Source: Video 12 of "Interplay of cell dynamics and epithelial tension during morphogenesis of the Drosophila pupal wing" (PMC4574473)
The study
The authors film the wing epithelium of living Drosophila pupae, track its cells, perturb its mechanics by laser or mutation, and build a continuum mechanical model of wing shape, in which the hinge and the blade are each represented by a rectangle joined to the surrounding cuticle by elastic links.

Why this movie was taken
It sets the model beside a real, perturbed wing. The wing is wild type and expresses E-Cadherin:GFP, which outlines the cells (grey). The extracellular matrix between the distal wing margin and the cuticle was cut by laser at the onset of phase II (about 22 h after puparium formation); the wing tissue itself was not cut. Purple shading marks the hinge (left) and green shading the blade (right); distal is to the right. The purple and green rectangle outlines are calculated by the model, with the distal links removed. Images are projections of the dorsal cell layer, taken about every 5 min. No clock or scale bar is printed.

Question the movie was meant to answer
How do the hinge and blade change shape over time after the distal cut, and how do the model rectangles compare with them?

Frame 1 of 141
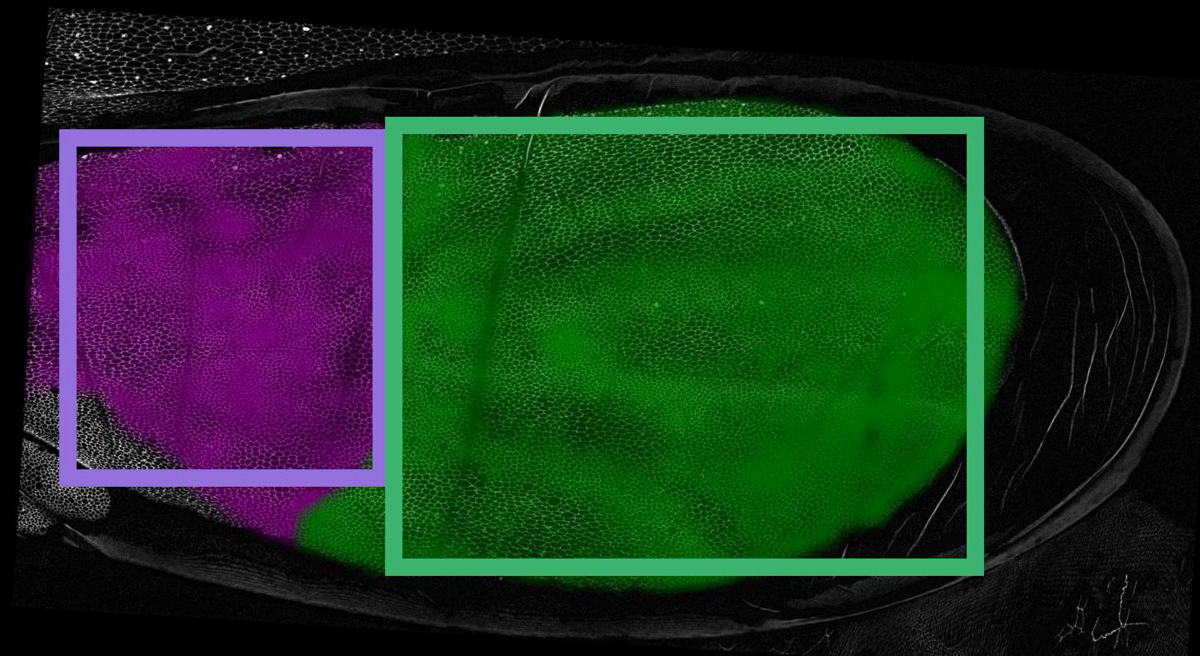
The pupal wing is a continuous epithelium whose shape depends on how its own contraction is resisted at its edges. E-Cadherin:GFP marks the adherens junctions, which hold neighbouring cells together and carry force between them. In unperturbed wings, other work shows that hinge cells contract and pull on the blade, while an apical extracellular matrix containing Dumpy anchors the wing margin to the cuticle. Held at both ends, the blade comes under proximal-distal tension, and it lengthens and narrows as its cells elongate, exchange neighbours and divide. Here the distal anchorage has been cut, so the movie asks what hinge contraction does to a blade that can no longer resist from its tip.

At this starting point the tissue still looks intact. Junctions form an unbroken polygonal network across the hinge, and the blade is broad, with a rounded tip. A wide space separates the distal margin from the cuticle, though one frame cannot tell how much of it comes from recoil after the cut. The model starts with a nearly square hinge and a blade about 1.3 times longer than wide. These rectangles stand for average dimensions, so the curved margin naturally crosses them. If the distal links matter, the blade should retract toward the hinge rather than lengthen.

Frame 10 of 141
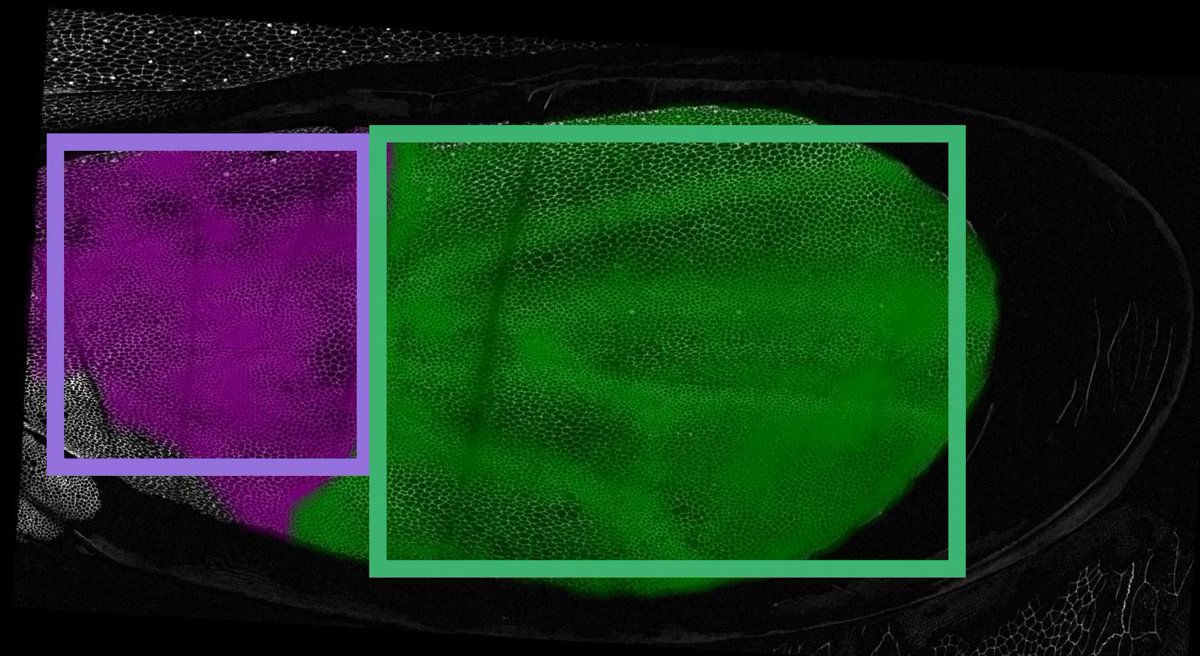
The blade is being drawn toward the hinge, as expected if hinge contraction no longer meets resistance at the tip. Over roughly 55 minutes the distal margin withdraws, widening its gap from the nearly stationary distal cuticle by about 15%. Marked points in mid-blade move proximally by a similar amount, so most of this displacement is transport of the distal and central blade as a unit, with little shortening between them. The margin retreats gradually, a little faster at first; elastic recoil alone would usually finish within seconds to minutes, so ongoing contraction against viscous tissue is the likelier drive.

The hinge is already contracting along both axes. Cells in its proximal part move bodyward only about a quarter as far as those in its distal part, so the tissue between them shortens by about 6%, while its anterior and posterior sides draw together by about 3–5%. The model catches the narrowing, with a hinge about 5% less wide, but shortens it by only about 1%; its blade barely changes shape and moves proximally. Apical cell constriction or cell rearrangement could shrink the hinge; the cell outlines here do not separate them.

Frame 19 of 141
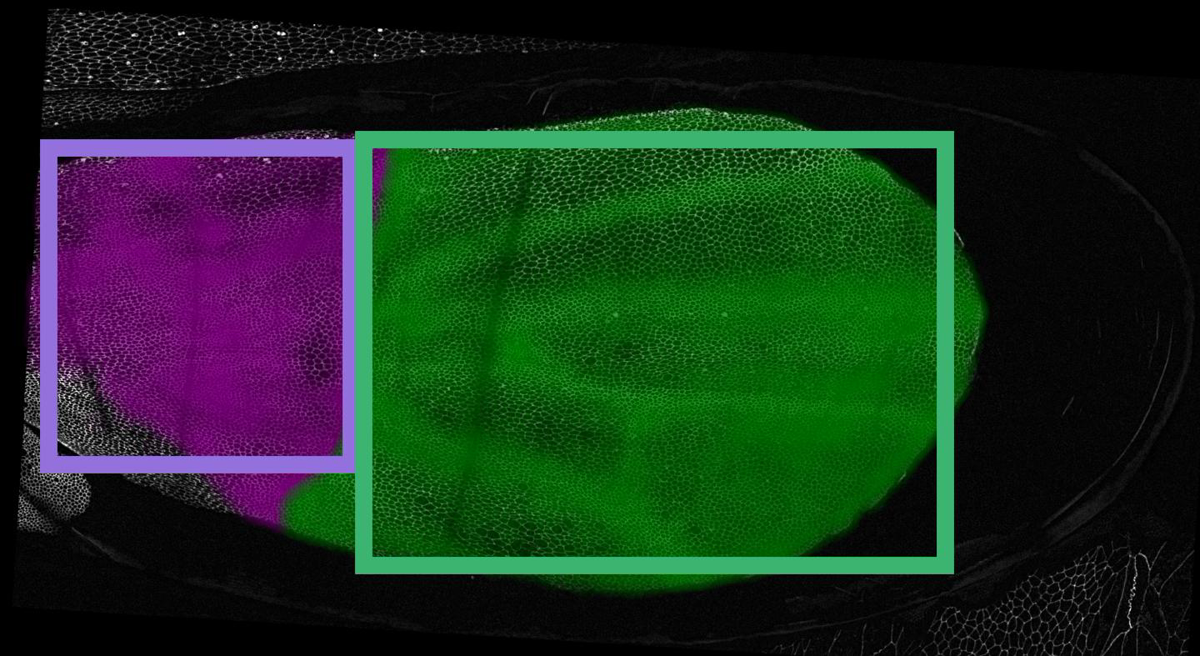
Hinge contraction is still reeling in the freed blade, but more slowly. Over these roughly 55 minutes the distal margin withdraws about two-thirds as far as before, widening its gap from the cuticle by about 7%. Mid-blade landmarks move proximally at least as far as the tip and keep nearly the same spacing, so the blade is still mostly transported rather than shortened. A patch of large cells in the distal hinge moves with them, while the proximal hinge barely shifts and the distal hinge's anterior side moves only about half as far as its centre. The hinge therefore keeps shortening along its length, most strongly through its central and posterior parts. The anterior end of the hinge-blade boundary also lags, perhaps because matrix links along that side, spared by the cut, still hold it.

The model hinge shortens and narrows by about 2–3% each, and its blade slides proximally with little change in length while narrowing by about 2%. Averaged rectangles cannot capture the uneven pull across the wing. The slowing could mean that remaining attachments are taking up load or that contraction is weakening; shape alone cannot decide.

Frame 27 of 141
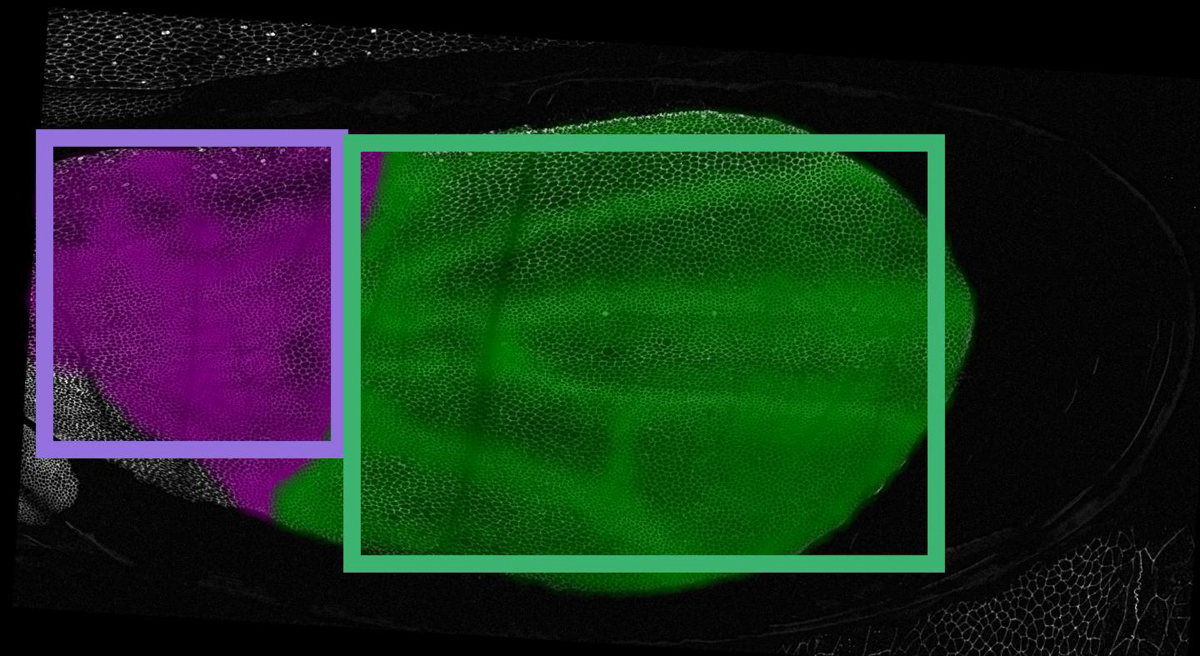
The hinge keeps hauling the unanchored blade toward the body, still slowing, though only gently. In about 50 minutes the distal margin withdraws enough to widen its gap from the cuticle by about 5%, a rate roughly a fifth below that of the previous interval. Motion that persists for hours and decays this gradually favours sustained contraction over fading recoil. Mid-blade landmarks and the large-cell patch in the distal hinge move proximally by a similar distance, while the hinge's proximal edge stays nearly in place, so the lost length lies within the hinge.

The posterior hinge and neighbouring blade also shift anteriorly, but the anterior hinge-blade boundary still lags. Spacing between mid-blade landmarks is unchanged. In intact wings, the blade would lengthen as the hinge pulls against the distal anchor; here it probably yields by moving, without enough axial tension to stretch it.

The model agrees: its hinge shortens by 2–3% and narrows by about 2%, while its blade keeps its length and narrows by only about 1%.

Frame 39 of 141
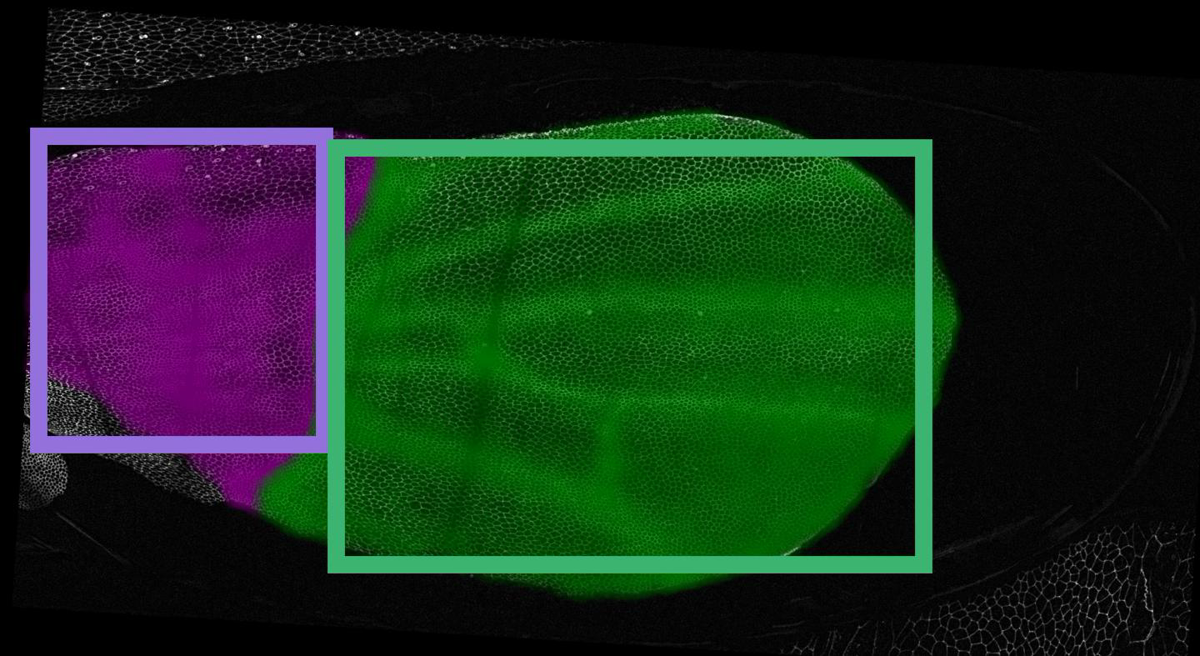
The hinge is still shortening and carrying the blade with it. Over about 70 minutes the tip withdraws enough to widen its gap from the distal cuticle by roughly 7%, a pace close to the previous one. The large-cell patch in the distal hinge travels farther than the tip and mid-blade landmarks keep pace with it. Along the wing's centre the proximal blade moves slightly farther than mid-blade, a first hint of local stretching, while the two distal landmarks on L3 come about 2% closer; the blade as a whole shows no clear net elongation. The anterior hinge-blade boundary moves only about two-thirds as far as the central boundary, consistent with drag or surviving attachments there.

Tissue just posterior and proximal to the hinge also keeps moving proximally, as it has since the start. Part of the blade's displacement may therefore come from the hinge being drawn bodyward by, or yielding to, its proximal connections, as well as from its own contraction.

The model has the same trend: its hinge shortens by about 3% but narrows by only about 1%, and its proximal edge drifts bodyward. Its blade slides proximally almost unchanged in length.

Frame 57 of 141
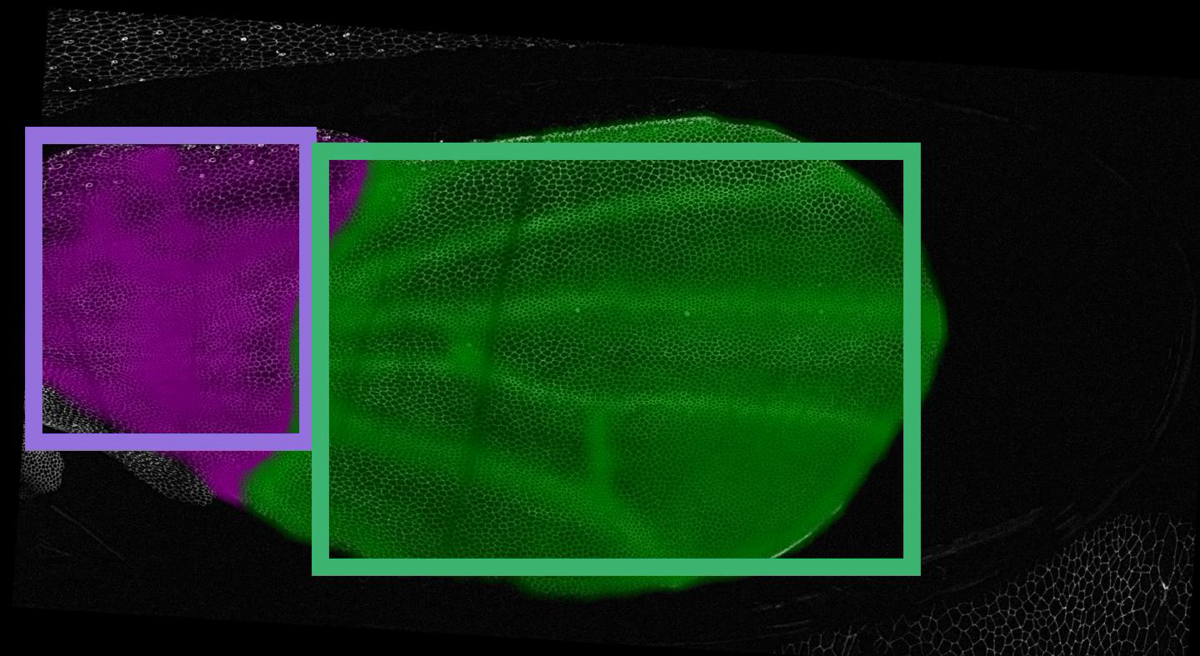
The hinge is still contracting against a free blade, but at a reduced pace. Over about 1.8 hours the tip retreats enough to widen its gap from the cuticle by only about 6%, compared with 7% in the previous 70 minutes. Cells in the proximal hinge creep bodyward only about a third as far as the distal large-cell patch, so most of this movement is shortening within the hinge. The posterior hinge draws in anteriorly only slightly.

Along the wing's centre, the hinge-blade boundary and proximal blade move nearly twice as far as mid-blade. This strengthens the sign of axial stretching in the proximal blade, perhaps because friction resists its sliding. The distal blade is compressing a little: the most distal landmark on L3 moves farther than its neighbour, which comes about 2% closer to it.

Veins and the posterior crossvein stand out more sharply, probably as vein cells differentiate and constrict apically, so patterning continues without normal elongation.

The model hinge shortens by about 4% with almost no narrowing; its blade remains nearly unchanged in shape.

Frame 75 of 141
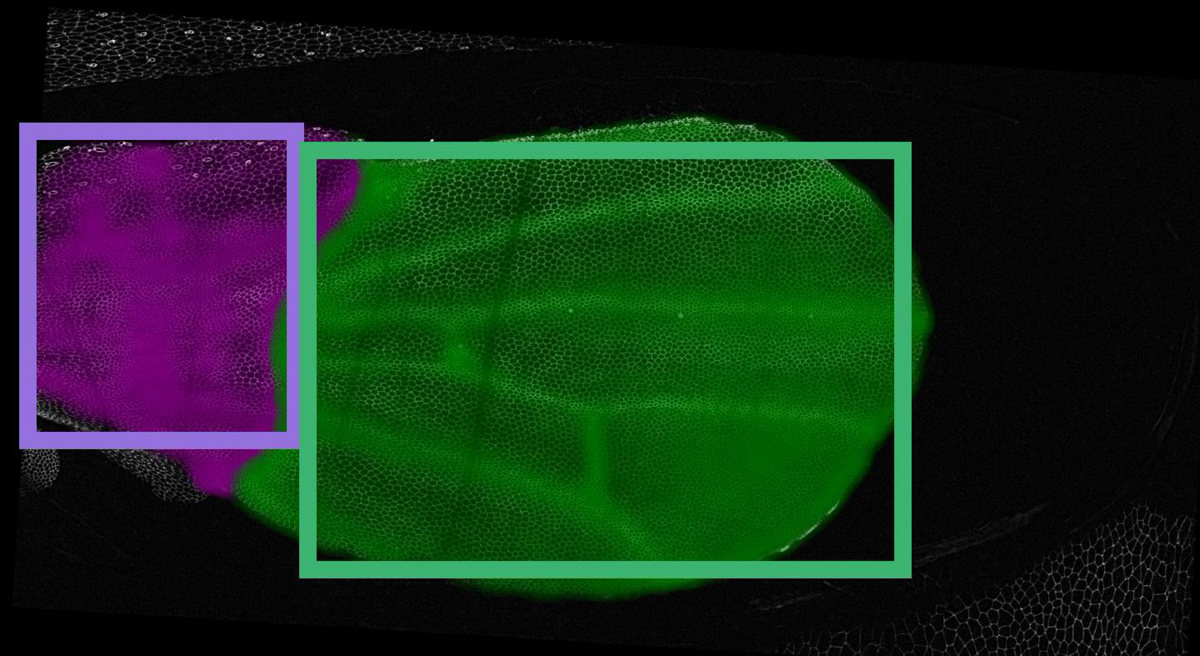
The hinge is still hauling the blade bodyward at the slow pace of the last interval: over about 1.8 hours the tip retreats enough to widen its gap from the cuticle by roughly 5%. The pull is now more unevenly transmitted. The central hinge-blade boundary moves farthest, mid-blade landmarks only a third to a half as far, and the tip nearly twice as far as mid-blade. The proximal blade is therefore stretching while the distal blade shortens, its two distal L3 landmarks coming about 3% closer. Friction or surviving lateral attachments probably hold back the mid-blade; the distal shortening could reflect cell contraction or rearrangement without resistance at the tip.

The hinge's proximal cell patch shifts bodyward slightly more than before, but the distal patch moves more than twice as far, so the central hinge still shortens by about 7% as it slides. Its anterior edge again lags.

The model hinge shortens by 2–3% without further narrowing and drifts bodyward. Its blade lengthens and widens by about 1% at most, so it misses these opposite local strains.

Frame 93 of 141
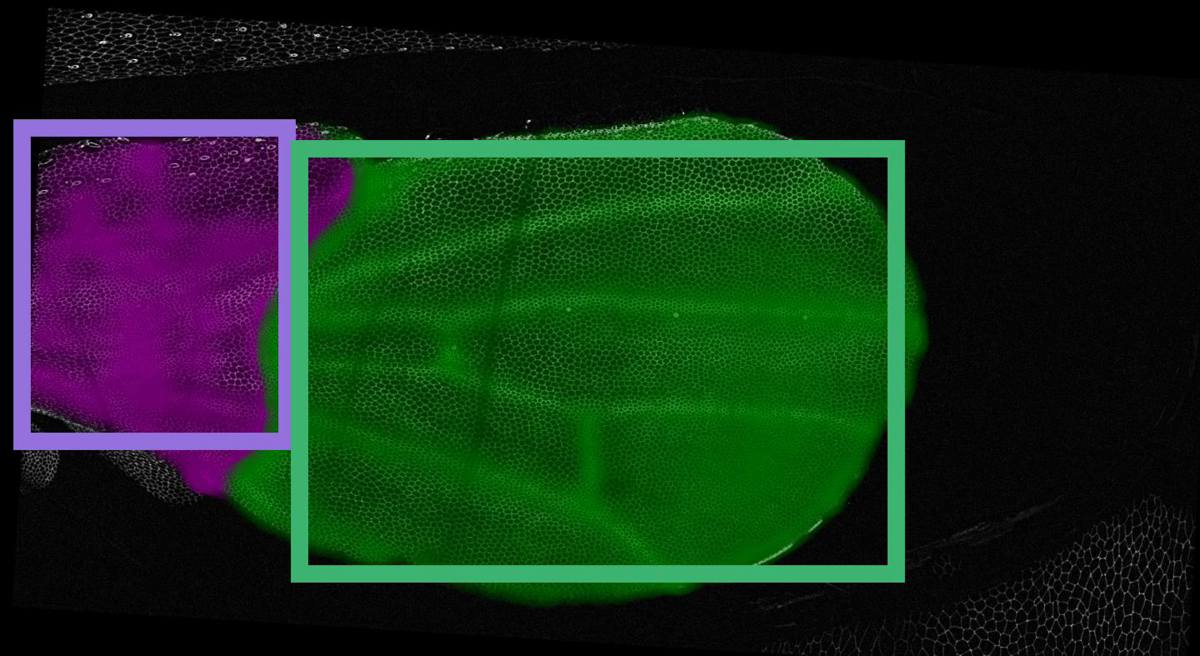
The pull on the freed blade is fading at its far end while hinge tissue still moves bodyward. Over about 1.8 hours the tip retreats enough to widen its gap from the cuticle by only 2–3%, roughly half the previous pace. Movement is graded: the central hinge-blade boundary travels about twice as far as the tip, while the most proximal of three bright points along the L3 vein, probably campaniform sensilla, barely moves. The proximal blade is therefore stretching by a few percent and the sensilla are drawing slightly closer together, supporting the local strains suspected earlier. Friction or surviving lateral attachments could resist the pull, while the distal blade relaxes or contracts without a tether.

Both central hinge patches shift proximally, the distal one farther, so the hinge is sliding as well as shortening. The model hinge shortens by only about 1% and now widens slightly. Its blade widens by about 1% at nearly constant length, so elongation remains absent on average.

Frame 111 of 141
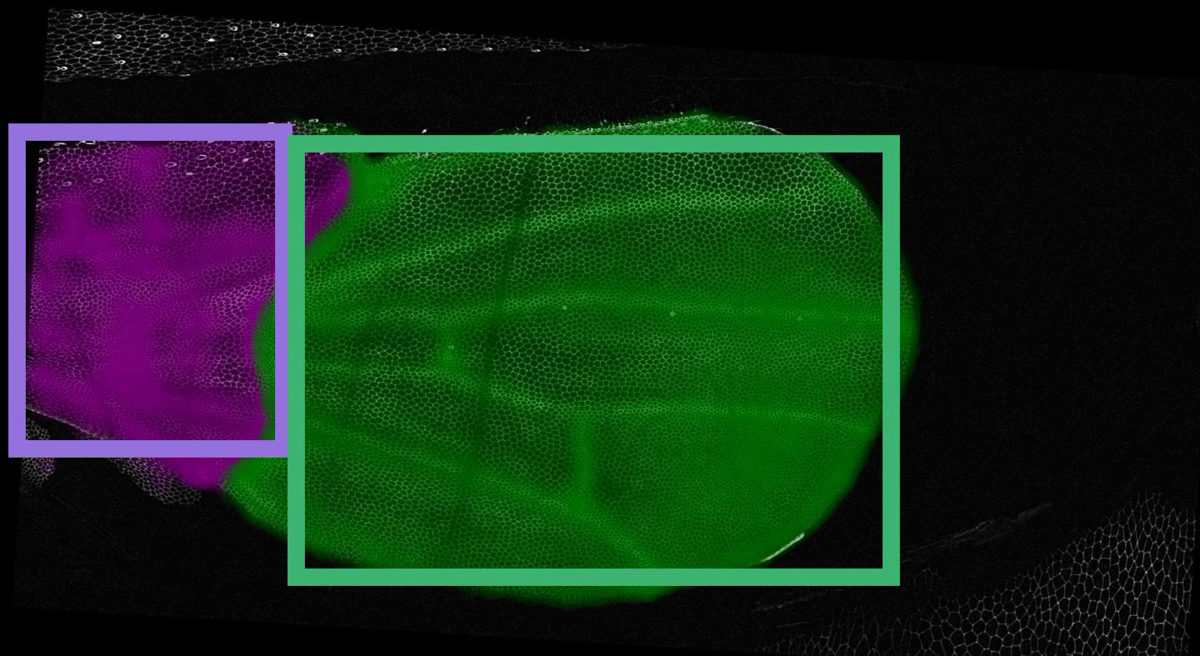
The hinge has almost stopped changing shape, but the wing is still creeping bodyward, so hinge contraction itself now seems a small part of the motion. Over about 1.8 hours the tip retreats enough to widen its gap from the cuticle by only about 3%, about as slowly as before. The proximal and distal hinge patches move bodyward by similar small distances, leaving no resolvable shortening between them. Pull from more proximal tissue, or slow relaxation of its attachments, could explain this sliding.

The blade moves nearly as a unit: the central hinge-blade boundary, the L3 points and the tip shift by similar small amounts, the tip slightly farthest. Last interval's proximal stretching is therefore not clearly continuing, while the two distal L3 points still draw together by 1–2%. The posterior margin and posterior end of the posterior crossvein move slightly posteriorly while the anterior margin holds, so the blade broadens slightly, probably because little axial tension remains to narrow it.

The model hinge is nearly constant in size and drifts proximally and posteriorly; its blade widens by about 2% at constant length, matching the trend but somewhat exceeding the visible broadening.

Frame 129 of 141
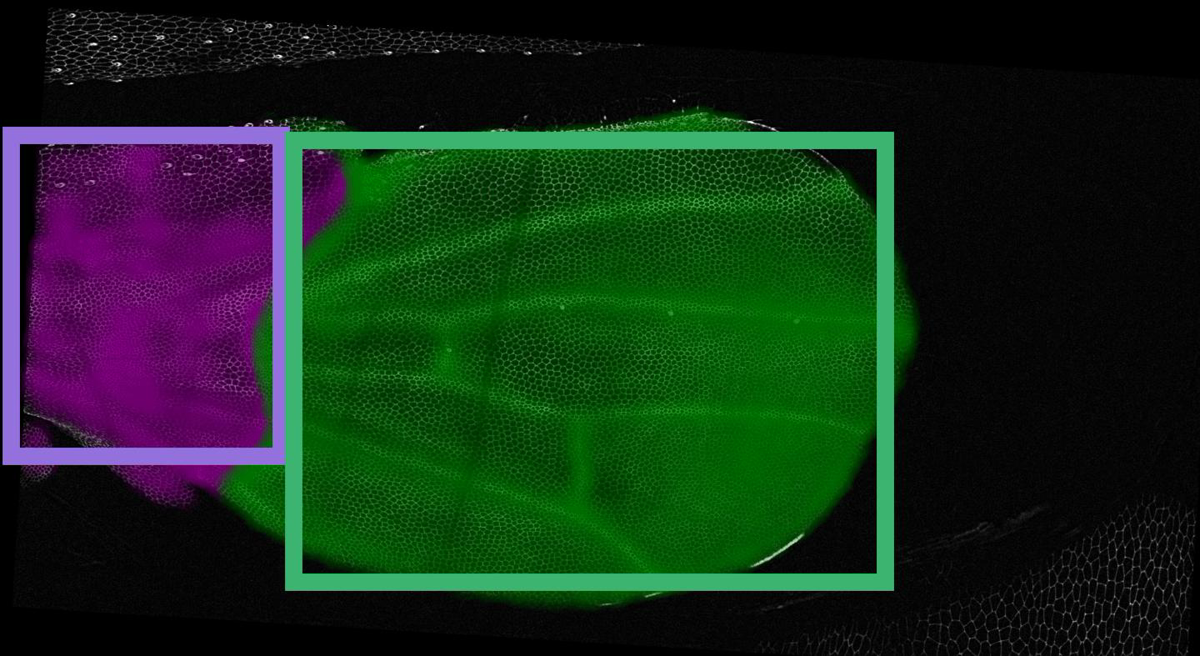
The blade and distal hinge have come almost to rest, but the proximal hinge has not. Over about 1.8 hours the tip and central hinge-blade boundary barely move, the L3 points shift proximally only slightly with nearly unchanged spacing, and the distal hinge's large-cell patch holds its place. Cells in the proximal hinge still creep bodyward, about as fast as before, so the two hinge patches are drawing apart again by about 4%: the hinge is now lengthening slightly rather than contracting. Pull from more proximal tissue against a weakening hinge contraction is a likely cause. The hinge shading now includes posterior cells already present, so this is not hinge growth.

The posterior margin still edges posteriorly, continuing the slight broadening. The posterior crossvein and L4 keep about the same width, so vein refinement has levelled off, again without blade elongation.

The model blade shortens by under 1% and widens by about 2%. Its hinge expands by about 1% each way and its proximal edge drifts bodyward, much as the proximal hinge tissue does. Its blade remains about 1.3 times longer than wide, as at the start: the freed blade has been relocated rather than elongated.

